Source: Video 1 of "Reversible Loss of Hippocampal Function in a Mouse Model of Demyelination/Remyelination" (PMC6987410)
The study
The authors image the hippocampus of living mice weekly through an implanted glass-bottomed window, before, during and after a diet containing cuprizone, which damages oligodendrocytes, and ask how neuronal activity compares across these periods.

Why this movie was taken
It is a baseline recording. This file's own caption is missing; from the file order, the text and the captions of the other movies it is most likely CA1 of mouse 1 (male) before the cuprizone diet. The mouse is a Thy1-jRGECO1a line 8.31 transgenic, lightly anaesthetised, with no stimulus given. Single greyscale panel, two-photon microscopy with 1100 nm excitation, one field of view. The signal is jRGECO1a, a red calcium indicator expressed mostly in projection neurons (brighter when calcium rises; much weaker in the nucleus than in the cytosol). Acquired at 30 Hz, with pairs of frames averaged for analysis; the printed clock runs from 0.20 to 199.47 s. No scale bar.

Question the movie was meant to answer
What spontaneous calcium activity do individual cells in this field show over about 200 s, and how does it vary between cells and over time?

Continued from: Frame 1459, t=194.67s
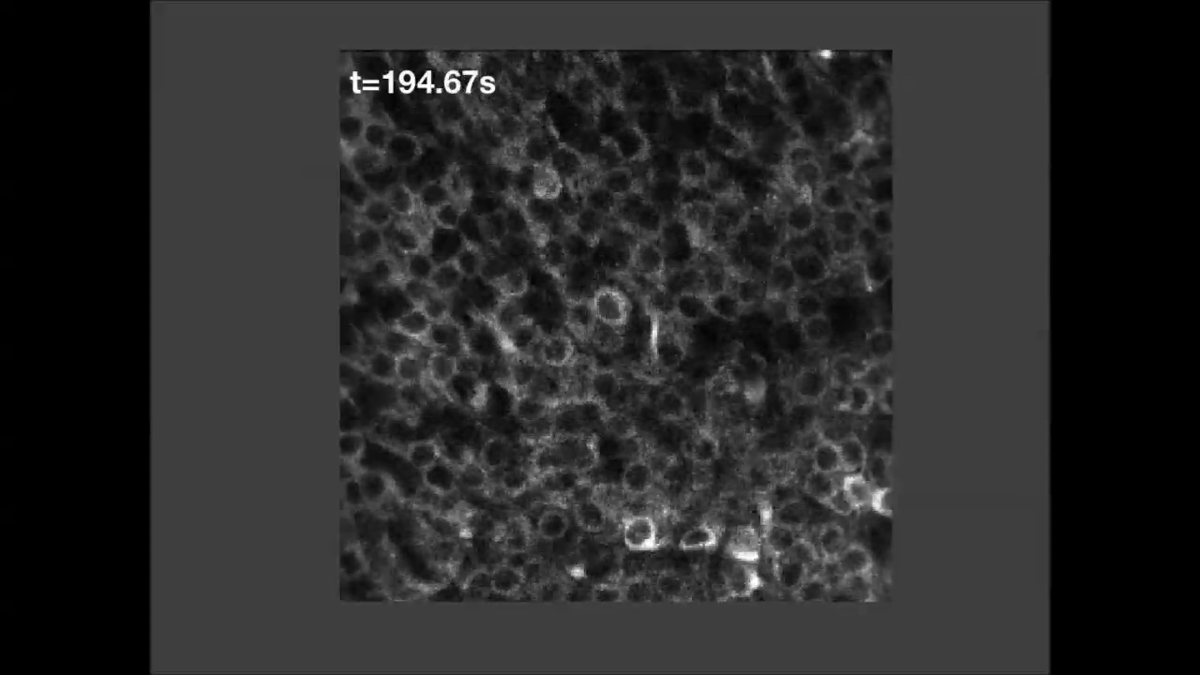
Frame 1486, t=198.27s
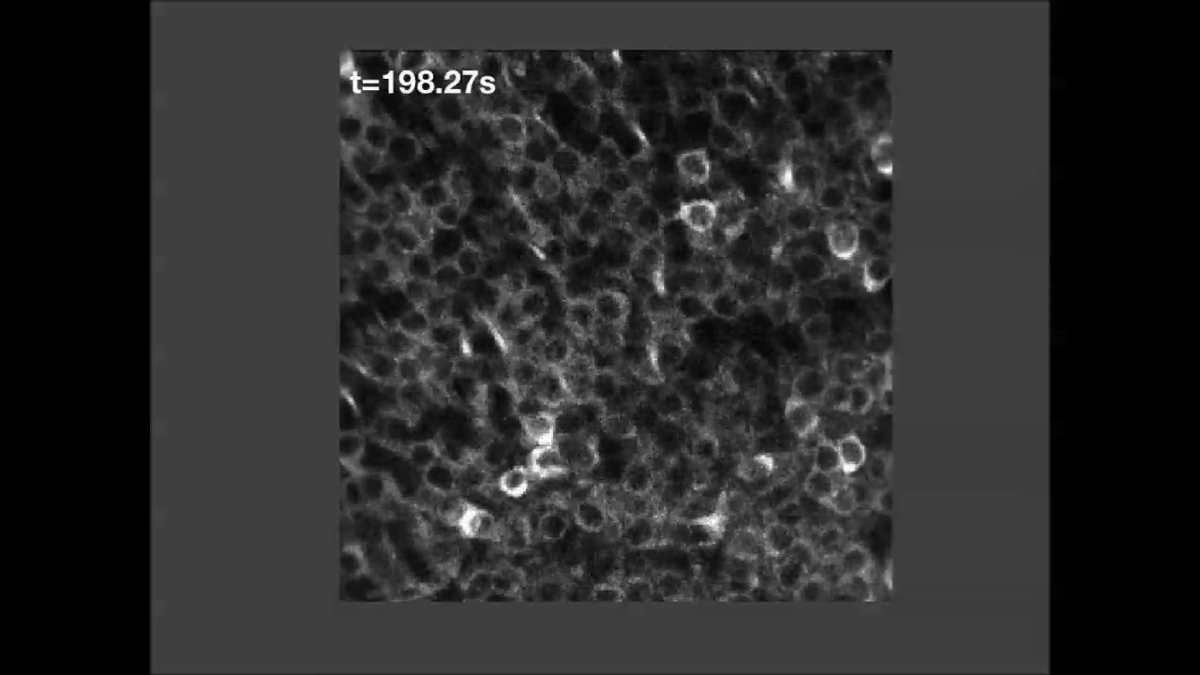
The layer runs down from one scattered burst of firing to a few cells, then recruits the widest group of near-simultaneous onsets so far. By 195.07 s the late lower group has dimmed, and several separate neurons, including two lower central ones, show intense jRGECO1a in cytosol around dark nuclei. Most are near baseline by 195.87 s, when two touching somata right of centre light up together; both have recovered by 196.67 s.

One right-side neuron with a short process, probably its proximal dendrite, is bright from 195.07 s, fades by about 196.3 s and fires again at 196.67 s. It is dim by 198.27 s, when its immediate neighbour is bright instead.

At 197.47 s few cells are active. An angular lower soma bursts then, dims at 197.87 s, and fires a second time at 198.27 s with the large group: three closely packed lower-left somata, several upper-right ones and slanted processes, most of them at baseline 0.4 s earlier. The resting rings are unchanged. About twenty sites rising within 0.4 s is more than independent firing at these rates would usually give, so shared excitation or brief disinhibition is favoured, though neither is measured.

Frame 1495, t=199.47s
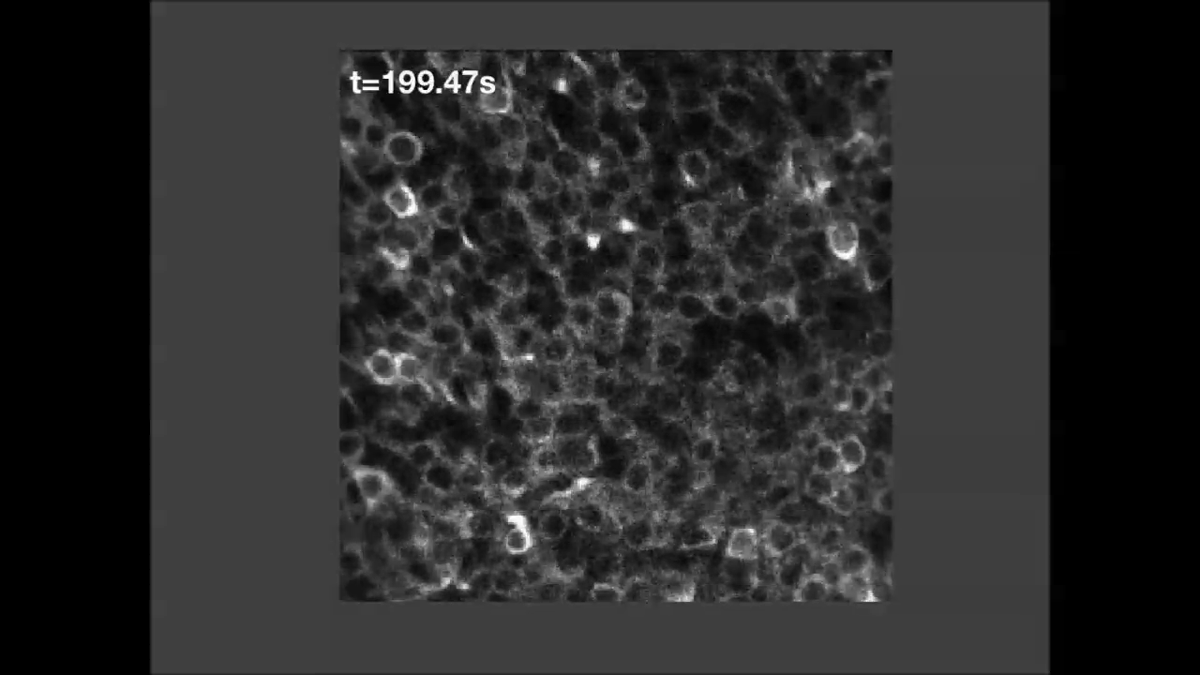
The recording ends as it ran throughout: one scattered group recovers while another fires. The three packed lower-left somata do not recover together. By 198.67 s the outer two have dimmed while the middle one is still rising, and all have mostly faded by 199.07 s, so the middle neuron fired later or longer. A spindle-shaped soma beside them appears at 198.67 s and is largely recovered 0.4 s later, probably a short burst. One upper-right neuron dims at 198.67 s, then brightens through 199.47 s, so it fired again.

Activity eases only partly at 199.07 s, with many cells still carrying decaying calcium. Within the next 0.4 s several left-side somata, two of them touching, and several compact bodies brighten. Shared excitation or brief disinhibition could recruit them, though chance remains possible.

Over 200 s, this baseline circuit shows sparse, brief transients, unevenly shared among repeaters, with lulls, loose clusters and no evident fixed ensemble. Across the recording, onsets cluster more than independent firing at the same rates would give, but the large groups share few members.

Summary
This field is most likely the CA1 pyramidal layer, where spiking admits calcium and jRGECO1a brightens in the cytosol until the calcium is cleared. Firing was sparse throughout: at 0.20 s a few neurons stood out while most remained dim rings, and most of the bright ones had faded within about 1.5 s. The layer fell nearly silent around 64.13, 92.93, 132.60 and 163.87 s. Sampled every 0.4 s, transients rose within one step and typically kept about 45% of their signal after 0.4 s and 20% after 0.8 s. Scattered groups formed and dissolved, including those at 0.87, 51.67, 174.67, 193.47, 198.27 and 199.47 s, with largely changing members. Some neurons returned repeatedly, and neighbours sometimes fired together and sometimes alternated. Excitatory drive, inhibition and each cell's excitability probably shape this turnover, but none was measured. Bright streaks were probably dendrites; the resting rings stayed in place during the main surges, so plane shifts are an unlikely cause.

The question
The movie answers this partly. It clearly shows brief, sparse, spontaneous transients: 100.13 to 101.73 s and 174.67 to 175.87 s show individual rises or decays. Of 224 sites that became active (somata and fragments together), about 8 were typically raised at once, from 1 to 27. Cells differ: some fired once and others many times. An upper-right soma is bright at 165.47 and 199.47 s, for example. Activity also varies over time, from near silence at 163.87 s to the surge at 174.67 s. Mean activity was fairly even up to 180 s and about a third higher in the last 20 s. I saw no fixed ensemble. These counts depend on the threshold and 0.4 s sampling; spike rates and the share of silent cells need full-rate traces. Expression and plane of section prevent ranking cells by brightness, and one baseline recording says nothing about demyelination.

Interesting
1. Distant cells sometimes brighten together within 0.4 s, most strongly at 174.67, 198.27 and 199.47 s. Onsets cluster more than when each site's trace is shifted at random in time, so chance alone is unlikely overall, although any single group could still include coincidences. Shared drive, disinhibition or population events such as sharp-wave ripples could explain it. The large groups share few members; in other CA1 recordings, different ripple patterns recruit different cell assemblies (PMC9640218). Confidence is moderate for the clustering, low for the cause. Simultaneous field recordings would test ripples.

2. Three slanted segments roughly in line brighten at 189.87 to 190.27 s and fade by 191.47 s, the lowest peaking first. They may be one dendrite crossing the plane, carrying calcium from backpropagating spikes or local dendritic events, or separate processes. Confidence is low. Fast volumetric imaging of sparsely labelled neurons could link them to a soma.

3. Active cells differ in nuclear appearance: the upper-right soma has a greyer centre at 165.47 and 199.47 s, while others remain dark inside. Cytosol above or below the nucleus is the likelier reason, because the indicator carries a nuclear export signal and nuclear filling was not seen in these mouse lines (PMC6181368). Confidence is low. Z-stacks with a nuclear marker would test this.

